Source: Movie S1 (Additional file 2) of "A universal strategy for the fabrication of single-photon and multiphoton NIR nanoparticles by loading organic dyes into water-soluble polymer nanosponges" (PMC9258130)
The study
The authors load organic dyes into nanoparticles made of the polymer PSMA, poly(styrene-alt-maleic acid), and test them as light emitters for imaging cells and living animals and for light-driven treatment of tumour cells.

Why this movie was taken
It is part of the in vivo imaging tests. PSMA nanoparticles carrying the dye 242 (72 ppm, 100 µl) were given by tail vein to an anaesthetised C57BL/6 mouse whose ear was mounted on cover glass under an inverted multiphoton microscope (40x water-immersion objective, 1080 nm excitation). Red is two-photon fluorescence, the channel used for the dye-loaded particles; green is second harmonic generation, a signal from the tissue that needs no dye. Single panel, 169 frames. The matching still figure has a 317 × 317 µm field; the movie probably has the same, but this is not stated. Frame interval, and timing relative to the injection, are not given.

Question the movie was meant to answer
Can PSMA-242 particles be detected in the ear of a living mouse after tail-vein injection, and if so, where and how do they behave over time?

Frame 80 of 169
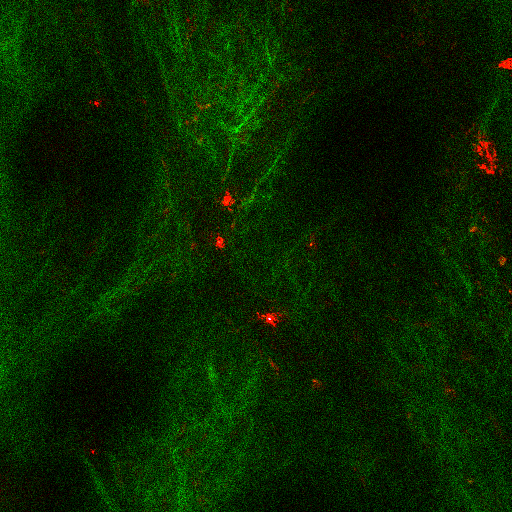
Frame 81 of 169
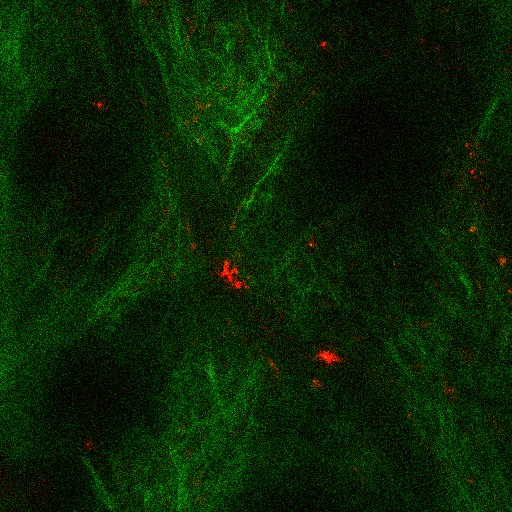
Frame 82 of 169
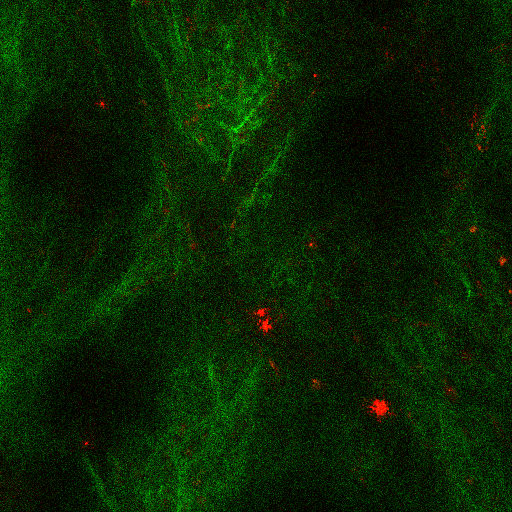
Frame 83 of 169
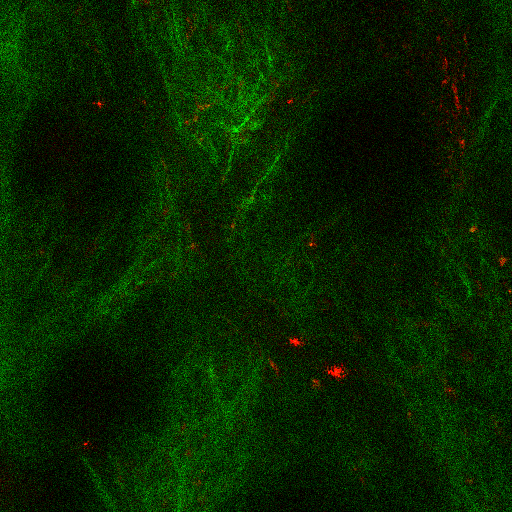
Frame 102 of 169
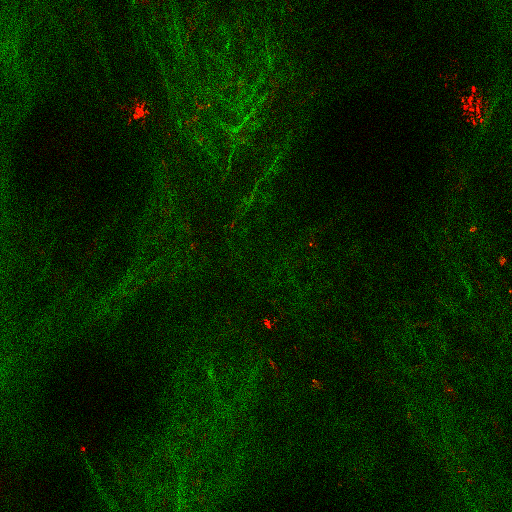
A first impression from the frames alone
One body is held about fifty frames, then released intact into flow. Seen: a small spot keeps nearly the same place from about 81 to 130, wobbling within a few µm. It then runs along the tributary and into the trunk at 131–139, and a second body follows the same route from 139. Inference: an apparently fixed spot can be blood-borne cargo held reversibly, for example by endothelial tethering, a plugged capillary or intermittent perfusion of a side branch. The hold is much longer than the other pauses, and a second body follows only after the release, which would fit a temporarily stalled capillary that reopened.

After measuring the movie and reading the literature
A glowing speck stalls, then flows on
In a mouse ear, one dye-bright body carried by the blood stopped in a thin side vessel for 51 video frames, jiggled a few micrometres, then left at about the same brightness and joined the main vessel; this was seen once, and why it stopped was not tested.

What cannot be tested comes first: no plasma, endothelium or cells are labelled and the frame interval is not given. So whether blood moved past the held body, whether it touched the wall, what it is, and how many seconds it waited are all open. The case is one event in one branch of one movie; 0 of 1 other movie repeats it.

The first reader's central observation holds. A thin tributary joins the main vessel from the lower left. One red body is present there in 51 of 51 frames, 80 to 130. It is not fixed like tissue spots: it wanders over about 7 x 6 µm, with an SD about ten times that of collagen or of seven of eight fixed red spots. At 131 it has left and a body of matching brightness lies 34 px downstream; by 135 it is in the trunk. Hold flux 4,282 and flux at 131-133 of 4,191-4,438 agree, so one object released intact is the simplest account. Release is faster than first written: what is seen at 133 upstream and at 139-143 is a second body, and the 133-139 link is inferred.

The cause is unsettled among the first reader's options. A body at least four times brighter left the same site within one interval at 41-42. A permanently narrow lumen catching anything large is therefore unlikely, though brightness is not size. No counted passage occurred in the hold, and steps afterwards were slower (16-51 against 90-95 µm/frame), while trunk and other feeders kept flowing. That fits a temporary flow stop. Against it: with three or four other passages in 131 frames the zero is weak (p 0.02-0.23), dim spots at 89 and 121 (the latter off the path) blur it, the speeds come from two bodies each, and the wobble is not stretched along the branch. A loose tether or lodging at a bend fits as well.

Two other feeders show bodies that creep for 7-10 frames, and one object is still stationary when the movie ends. The search that recovers this hold finds no clean equivalent in the PSMA-YI-1 movie.

The passages read say only that particles reached ear vessels. Fig. 4f matches frame 113 and shows the held body as an unarrowed dot. The nearest paper opened, PMC5919759, describes injected microspheres lodging in brain capillaries and washing out; short stalls are also known there. What remains is one ordinary event of a known kind in ear skin.

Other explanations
1. Plug by size at a fixed narrow point: about 15-20%, inside the lodging share. For: no counted passage in the hold; large bodies creep in the upper-left feeder (flux about 51,000, 101-107). Against: a brighter body left the same site within one frame interval at 41-42; the held body moves about 7 µm. Brightness is not size or stiffness, and vessel tone may have changed, so not excluded.

2. Series of different bodies arriving at one site: about 4%. For: frame interval unknown; two peaks are sometimes resolved (98, 117). Against: present in 51 of 51 frames at steady flux in a branch with only 3-4 other passages in 131 frames.

3. Held spot and released body differ: about 5%. For: a 21 µm jump at 130-131. Against: the spot vanishes in the frame when the moving one appears 34 px downstream at matching flux.

4. Fixed autofluorescence, drift or duplicated frames: <2%. Against: absent before 80 and after 130; collagen still; no identical adjacent frames.

5. Labelled leukocyte or platelet clump as the body's identity: about 15-20%. For: wobble, and a core with a changing dim halo. Against: no cell label; bodies appear in number from about frame 34-38, perhaps soon after injection, though timing is not stated.

6. Body outside the vessel: about 3%. Against: rapid entry and exit along the branch.

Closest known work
NEAREST: PMC5919759 (opened, passages), Reeson 2018. Mouse cortex capillaries obstructed spontaneously or by injected microspheres; 75-80% of those stalled >20 min recanalise within 24 h, by washout or angiophagy. Same: an injected particle stops in a capillary and returns to the blood. Left as new here: only the setting (ear skin, dye-loaded polymer particles) and a frame-by-frame record of one hold and exit.

PMC7671188 (opened, passages): says of that study that over two-thirds of obstructions by 4 µm spheres clear by dislodgement. Own work uses larger spheres in rat brain.

PMC9204343 (opened, passages): neural activity alters recanalisation of microsphere-plugged capillaries; obstructions can be ephemeral or persistent.

PMC10495839 (opened, passages): spontaneous capillary stalls in mouse cortex, most <8 s, then normal flow. Same: temporary stop in one capillary. Differs: red-cell shadows, brain, no particles.

PMC7696495 (opened, passages): gold nanoparticles followed as spots in mouse ear vessels by multiphoton. Same tissue and approach; the passages returned show no arrest and release. Straight vessels with little branching were chosen.

PMC11615809 (opened, passages): quantum dots monodisperse before injection form aggregates in mouse lung vessels, with slower flow. Differs: lung, no single release event.

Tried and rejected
Tissue motion or drift as cause of the wobble: rejected by registration and fixed-spot controls. Repeated frames: no identical adjacent frames. Bleaching: 20% dimming in the hold does not carry over to release. Periodic wobble: 10.7-frame peak in x only (p 0.014 to 0.002), chosen after looking; a 32-frame peak in y reflects slow wander; neither claimed. Lumen red signal as plasma marker: trunk changed little (12.8 to 11.8) and the branch has no clear lumen, so it cannot show whether blood moved. Red-cell shadows: not attempted for the same reason. Drop in passages as proof of blockage: too few events, p 0.02 to 0.23. General slowing of flow: trunk and other feeders kept carrying bodies. Searches for the same event in skin or ear gave nothing closer.

